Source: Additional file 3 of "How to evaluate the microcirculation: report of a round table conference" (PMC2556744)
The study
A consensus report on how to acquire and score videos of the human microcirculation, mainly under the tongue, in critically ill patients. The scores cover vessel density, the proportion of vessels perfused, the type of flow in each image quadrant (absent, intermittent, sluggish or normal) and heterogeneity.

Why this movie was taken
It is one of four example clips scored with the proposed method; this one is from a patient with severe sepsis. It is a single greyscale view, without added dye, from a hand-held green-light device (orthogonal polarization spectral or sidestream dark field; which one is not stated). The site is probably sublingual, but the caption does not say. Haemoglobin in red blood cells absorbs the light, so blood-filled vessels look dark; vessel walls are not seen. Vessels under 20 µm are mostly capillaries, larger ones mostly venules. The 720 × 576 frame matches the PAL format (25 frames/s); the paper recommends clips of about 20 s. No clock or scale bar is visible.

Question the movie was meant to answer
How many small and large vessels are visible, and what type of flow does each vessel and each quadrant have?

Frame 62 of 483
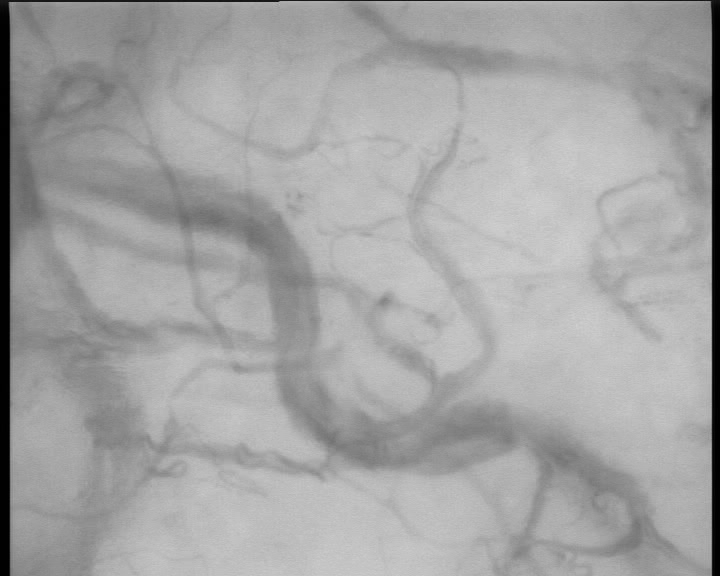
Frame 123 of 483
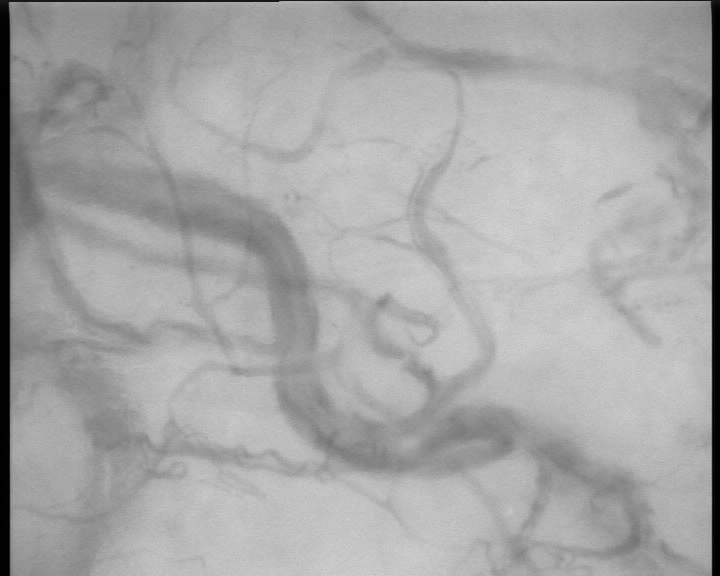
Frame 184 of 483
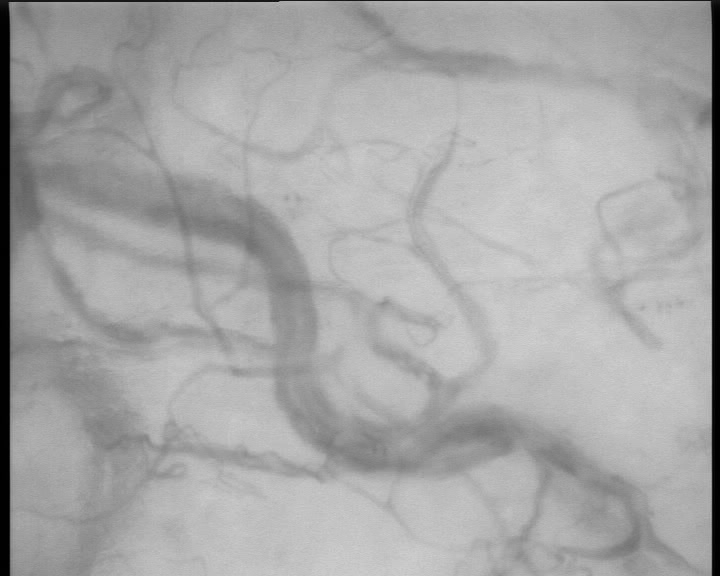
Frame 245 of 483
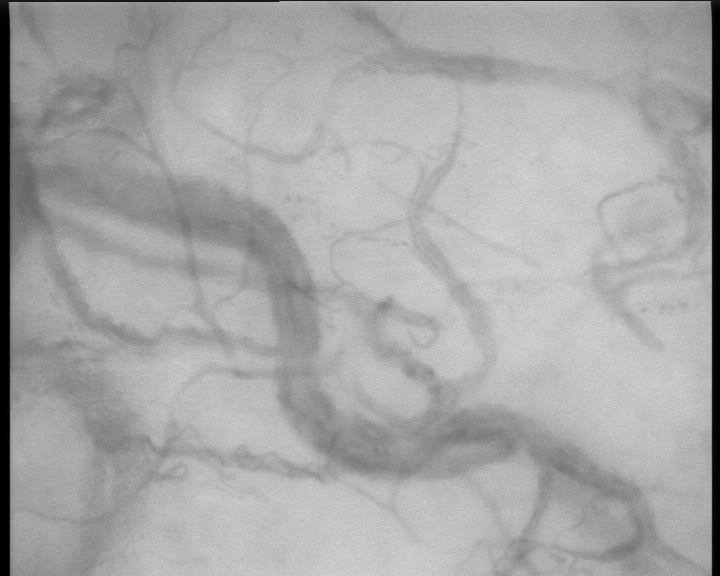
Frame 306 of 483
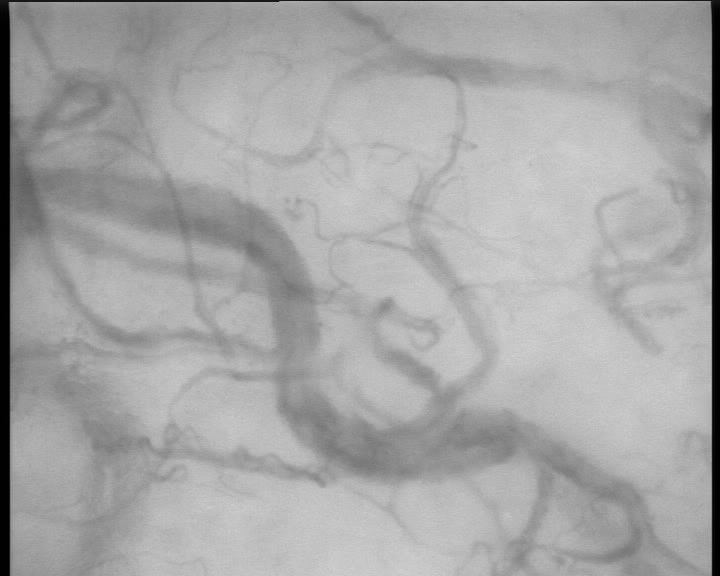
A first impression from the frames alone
The stalled red cells stay spaced apart and do not pack together, so the capillary may have lost its pressure difference and need not be plugged. Frames: separate dots slow, then stand as a spaced row (clear at 138-248) while the angular loop keeps flowing; the row restarts near frame 251. Inference: if a leukocyte or stiff cell blocked the red cells but let plasma leak past, later cells should pile up against it. No visible pile forms over about 6 s, so plasma was probably stationary too. A balance of pressure between the two ends of this branch would do this with no obstacle. A complete seal outside the visible segment would look the same. The two causes imply different problems: network pressure balance or a local blockage.

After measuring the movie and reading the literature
A small capillary cluster pauses, its cells unpacked
Once in this clip from a patient with severe sepsis, four dark red-cell bodies in one tiny vessel slowed, stood still for about five seconds with their gaps kept and then restarted, while nearby strands also went quiet and the rest of the view kept flowing; the cause lies somewhere the movie does not show.

What cannot be decided comes first. The clip has no plasma tracer, and neither the feed nor the outlet of this capillary is visible. Whether plasma stood still, or whether pressure was equal at both ends, was therefore not tested.

What is seen is a clear stop and restart, one event in one movie. Four dark bodies slow smoothly, rest from about frame 118 to 249 (about 5 s at an assumed 25 frames/s) and then move off within two frames. All four keep their order, and the distance from first to last stays at 39-41 px at nine time points. Individual gaps shifted during slowing: one narrowed from 16 to 11.5 px while its neighbour widened. No splice, duplicated frame or focus change explains it.

The method can see packing. In S4, another severe-sepsis clip, five tracked bodies in one arm moved 15, 10, 9, 4.5 and -0.5 px, closing on a fixed body. This is a positive control, and also a case in which slow cells do pack. The lack of packing in the main row argues against a leaky plug in that row, but weakly: only one new body emerged after slowing began. It cannot separate a lost pressure difference from a complete seal.

How local is the stop? Of 614 vessel tiles, 12 fell below half their flowing activity, and all 12 lie in one patch holding the row, its upper neighbour and the area left of the stub. These recover within about four frames, but go quiet at staggered times, near frames 54, 68 and 87-96. Adjacent strands are not independent, and the one well-separated strand, at y 340, was often quiet before the stop and resumed early. The angular loop dips slightly. A cause acting on a small neighbourhood from outside the visible row fits best, but a remote plug remains open. The upper strand also kept creeping the opposite way, its gap shrinking from 33.5 to about 11 px. If both strands are one hairpin, that is packing upstream and counts against the reader.

The source paper counts four intermittent vessels here without naming them; its three figures do not show this clip. Reversible stopped capillaries beside flowing ones are established in sepsis, and stationary red-cell shadows already define stalls in brain. What remains is one measured example, in which spacing and local extent were quantified. The observation stands; the preferred cause is only a possibility.

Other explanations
1. Complete plug or closure out of view: about 0.35; overlaps the best explanation if it sits in a shared vessel. For: abrupt restart and stuttering pauses. Against: gradual slowing.
2. Leaky plug within the visible row: about 0.1. Against: no net closing of the 4 bodies, whereas S4 shows the method can see closing. For: c2-c3 narrowed during slowing; only 1 new body (c1) emerged after slowing and none followed, so the no-pile test had little power.
3. Two limbs of one hairpin, turning beside the stub: about 0.2. For: opposed directions and joint slowing; upper-strand gap 33.5 to about 11 px between frames 90 and 156, which would be compaction upstream of the arrested row and count against the reader's claim. Against: faint bodies, hidden turn.
4. Probe pressure or motion: about 0.05. 602 of 614 vessel tiles do not fall to half; no registration jump.
5. Focus or frame artefact: under 0.02.
Rivals overlap and do not sum to 1.

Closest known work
PMC3224481 (opened, passages): nearest. Stopped and intermittent capillaries beside flowing ones in sepsis, reversible within minutes; microthrombi not essential; driving pressure discussed. Left as new: cell-by-cell spacing and the local extent of one stop.
PMC2556744 (source, opened): scores intermittent flow in this clip; no spacing or mechanism.
PMC3750825 (opened, passages): low driving pressure and outflow pressure in septic sublingual flow; statistical, not single-vessel.
PMC10495839 (opened, passages): mouse-cortex stalls defined by stationary red-cell shadows; network effects predicted; no spacing analysis in passages read.
PMC11249390 (opened, passages): endotoxin raises capillary stalling in mouse brain; no single-cell spacing in passages read.
PMC8962364 (opened, passages): leukocyte plugging as a cause of stalls, the plug rival; mouse brain.
PMC6750893 (title and opening only): red cells and flow balance at bifurcations.

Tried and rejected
First broad-kymograph reading that trailing cells gained on leaders: mislinked; narrow-strand positions show no net closing of the span. Splice or registration jump rejected. Fixed-spot tracks before frame 220 jumped to cells and were dropped. Automated velocity in fast flow has low correlation and is not quoted. My earlier statement that the stub stops with the row was too broad: the quiet part is the patch to its left. Heartbeat link to restarts not established. Pixel scale unknown, so no micrometres.

